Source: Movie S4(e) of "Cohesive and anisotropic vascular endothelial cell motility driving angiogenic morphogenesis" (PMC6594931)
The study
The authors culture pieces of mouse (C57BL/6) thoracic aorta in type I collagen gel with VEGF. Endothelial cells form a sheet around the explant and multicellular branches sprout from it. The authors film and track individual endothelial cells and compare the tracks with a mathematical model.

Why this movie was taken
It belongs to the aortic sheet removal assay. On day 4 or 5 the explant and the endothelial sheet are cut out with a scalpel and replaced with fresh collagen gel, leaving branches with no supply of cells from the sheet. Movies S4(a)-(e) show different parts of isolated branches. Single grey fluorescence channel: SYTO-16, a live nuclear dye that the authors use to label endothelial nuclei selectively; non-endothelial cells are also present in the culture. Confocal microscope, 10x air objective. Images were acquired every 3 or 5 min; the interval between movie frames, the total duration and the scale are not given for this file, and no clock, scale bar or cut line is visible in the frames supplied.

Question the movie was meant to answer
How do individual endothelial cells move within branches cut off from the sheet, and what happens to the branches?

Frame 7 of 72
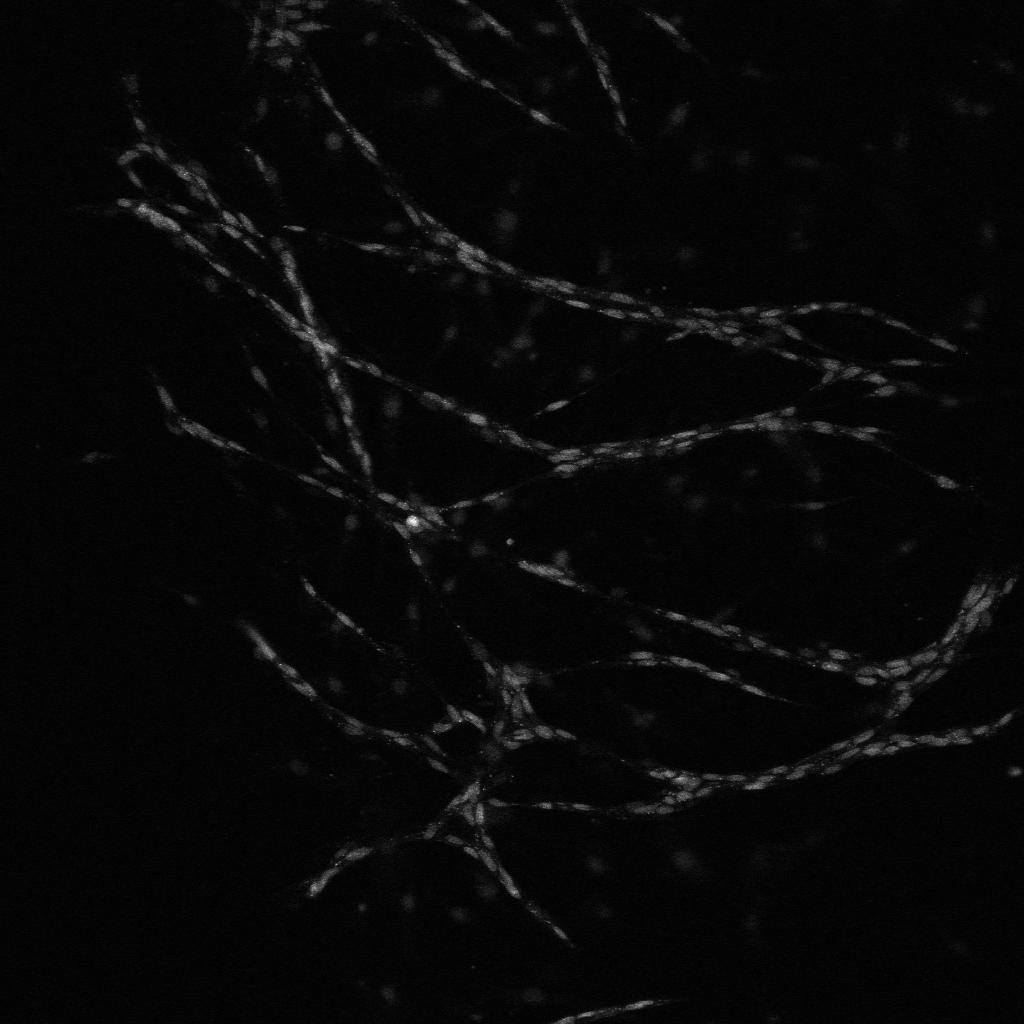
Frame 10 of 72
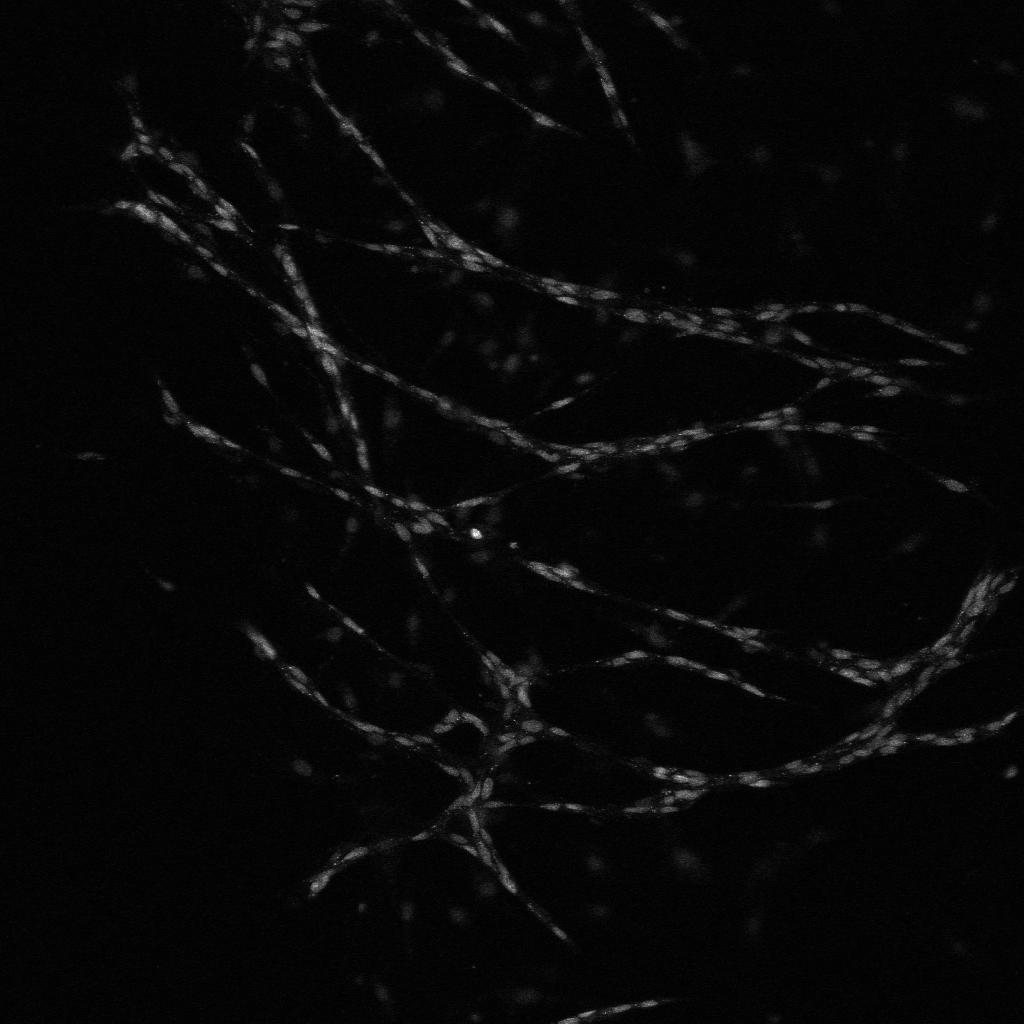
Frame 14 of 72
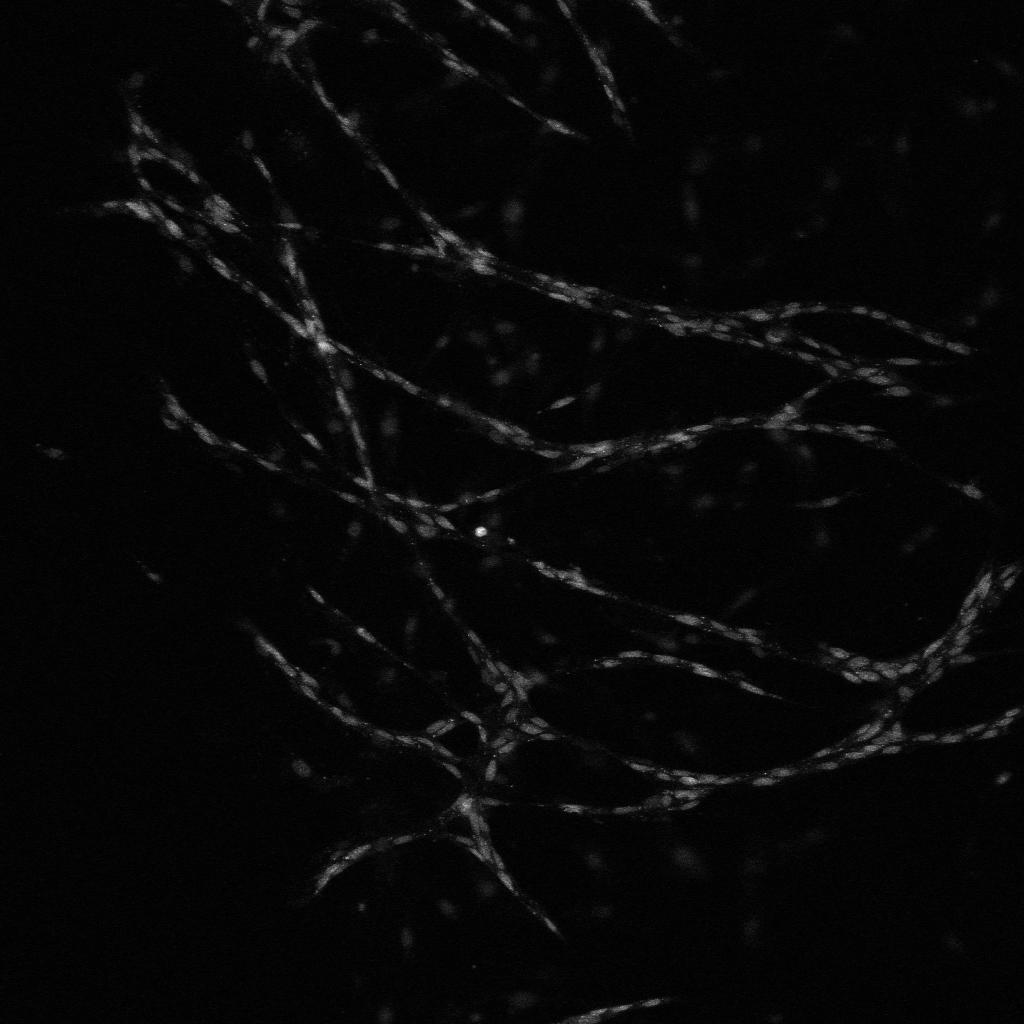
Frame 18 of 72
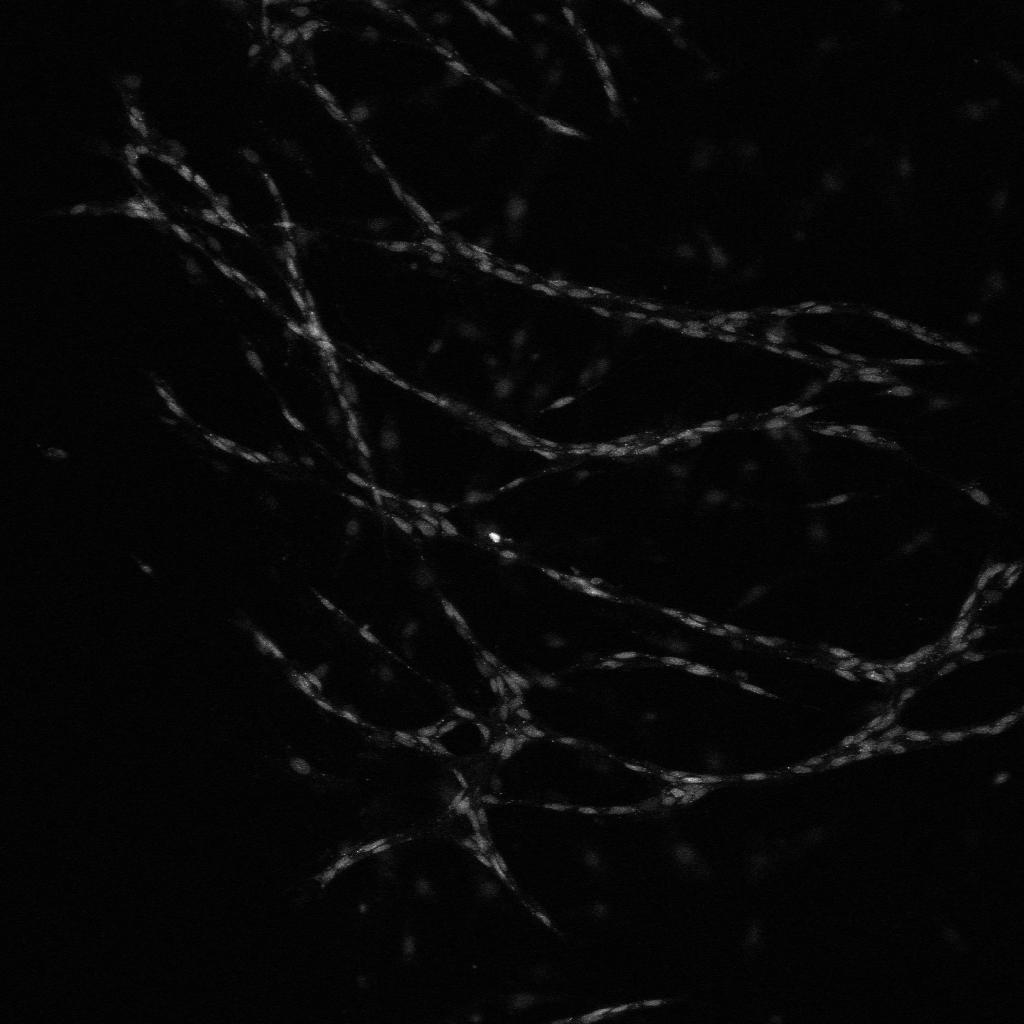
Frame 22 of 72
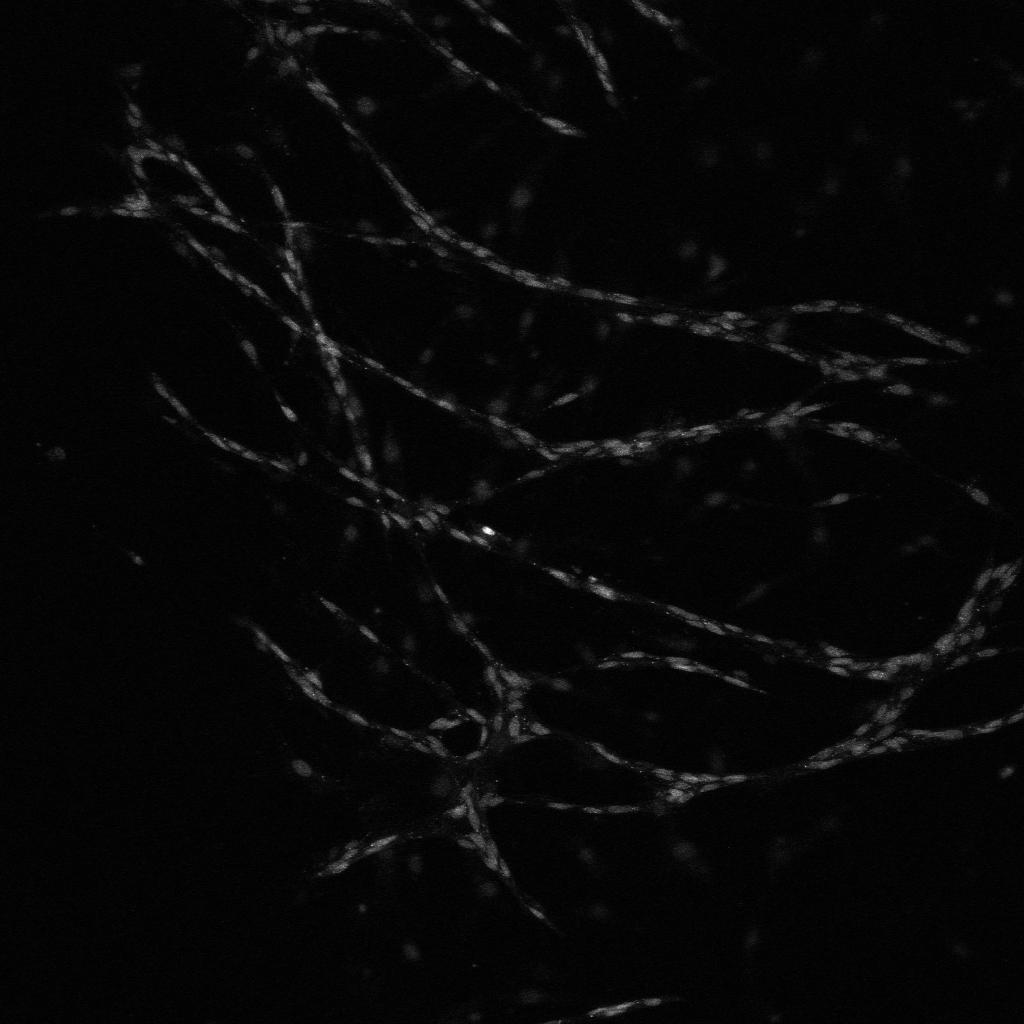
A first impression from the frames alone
Curved nuclei encircle a persistent small opening in a junction that grows more crowded. Frames show nuclei bent around a dark opening, clearest about frames 18-35, with crowding around it to the end. Most nuclei elsewhere are straight and aligned with a branch, so this circular arrangement is unusual. Inference: cells could surround a collagen pillar, a lumen seen in cross-section, a tight loop of two merging branches, or a large unlabelled cell. A stable ring while neighbouring cells come and go would be a trap or circulation site for migrating cells.

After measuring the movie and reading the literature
A shrinking gap ringed by vessel cells
At one junction of cut-off vessel sprouts, cells line up around an opening that was already a gap between branches in the first frame; it rounds off and becomes smaller without the cells circling it, which is probably ordinary remodelling of a sprouting network.

When the sheet feeding an aortic sprout culture is cut away, the remaining branches keep rearranging. At one junction of Movie S4(e) the first reader saw curved nuclei around a persistent opening and suggested a site that traps or circulates cells. The opening is real, at 1 site in 1 of 6 movies viewed. Its structure cannot be settled here: there is no depth, collagen or junction signal.

The gap is visible throughout. In frame 1 it is already a polygon between two strands converging from the left and the junction. In frames 3-16 a nucleus from an upper-left strand appears to turn over the top and down the right edge; by about frame 20 nuclei line every side. The inside is about as dark as the gel. Drift is a few pixels and no frame repeats.

The ring changes. Its dark core is about 950 px2 at frame 20 and 420-560 px2 in frames 68-72. Radial outlines fall to about frame 50, then level off or, at the loosest threshold, partly regrow. The shrinkage is therefore 25-55%, depending on method, without steady closure. Rim alignment peaks at 0.52 in frames 25-36 and drops to 0.21 by frames 61-72, no better than other gaps at 0.23 in a rough comparison.

There is no net circulation: -12 degrees over 56 steps, with an added 6 degrees per frame recovered as 5.8. By eye, nuclei move both ways and one crescent stays for about 30 frames. The junction gained 15% more nuclei and the whole field 19%, so it is not specially crowded.

I favour a mesh opening: gel enclosed by converging branches and narrowed as cells move along its edge (about 72%; enclosure and collagen are inferred, the cause untested). Crossing strands are the main rival (12%). The tight ring recurs in 0 of 5 other movies; looser gaps that look smaller or fill occur in 2 of 5, S4(a) and S4(b) (none). The automated scan was insensitive.

The source text and Figure 4 treat linear branches and U-turns, not this ring; the image of Supplementary Figure S3 was not seen. Meshes formed by sprout fusion and closing of small gaps are already described. What remains is one well-seen example of a known kind.

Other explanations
1. Strands crossing at different depths and only looking closed (about 12%). For: 2D record, haze beside the rim, loosened ring late. Against: sharp nuclei on all sides around frames 20-35 and nuclei following the bend. Not testable without depth.
2. Lumen seen in cross-section (about 5%). For: a lumen would be dark, and the paper mentions lumens near the basal sheet. Against: branches lie in the image plane and the space begins as a gap outside them.
3. Large cell with no visible stain (about 5%). For: a rounded obstacle would bend nuclei. Against: non-endothelial nuclei show dimly in this channel, none is visible inside, and the shape follows the strands.
4. Trap or circulation site (about 3%). For: one crescent nucleus stays for about 30 frames (by eye). Against: no net rotation, movement both ways, crowding no greater than the field. Individual dwell times were not measured, so holding of some cells is not excluded.
5. Drift, repeated frames or display: excluded as the cause of the ring; late brightness changes do affect counts and areas.

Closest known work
Nearest opened: PMC10706262 (passages), zebrafish caudal vein plexus: pillars and intercapillary meshes arise partly by fusion of sprouts, pillar diameter often shrinks, and sprout fusion needs no flow. Same: a space enclosed by joining sprouts and then reshaped. Differs: in vivo, lumenised vessels, pillars about 1.7 um, and most larger meshes (39 of 62) grew.
PMC12074657 (opened, passages): endothelial networks on Matrigel lose lacunae by merging and by closing of smaller ones. Same: small gaps closing during remodelling. Differs: culture on a surface, phase contrast, no tracked nuclei.
Not opened, abstract openings only: PMC8669669, capillary meshes enclosing tissue islands in chick; PMC7081232, vessel loops encircling interstitial tissue in human lesions.
Left as new: one example, in isolated aortic sprouts in collagen, of bent nuclei lining such a gap with two-way movement and no net rotation.

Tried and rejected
Dark-region segmentation gave no usable core in frames 1-19 and 34-43 (and 51-53) because the rim was open or the mask leaked. The first radial script crashed; the second uses hand-anchored centres, leaks through gaps, and gives upper bounds in frames 7-13. The hole scan was too insensitive to prove absence. The alignment comparison was contaminated by the ring. Rim nuclei were not tracked individually; the rotation test can miss equal two-way exchange, which rests on reading the kymograph. Junction-specific crowding and net circulation were tested and not supported. Steady closure was not supported after frame 50.

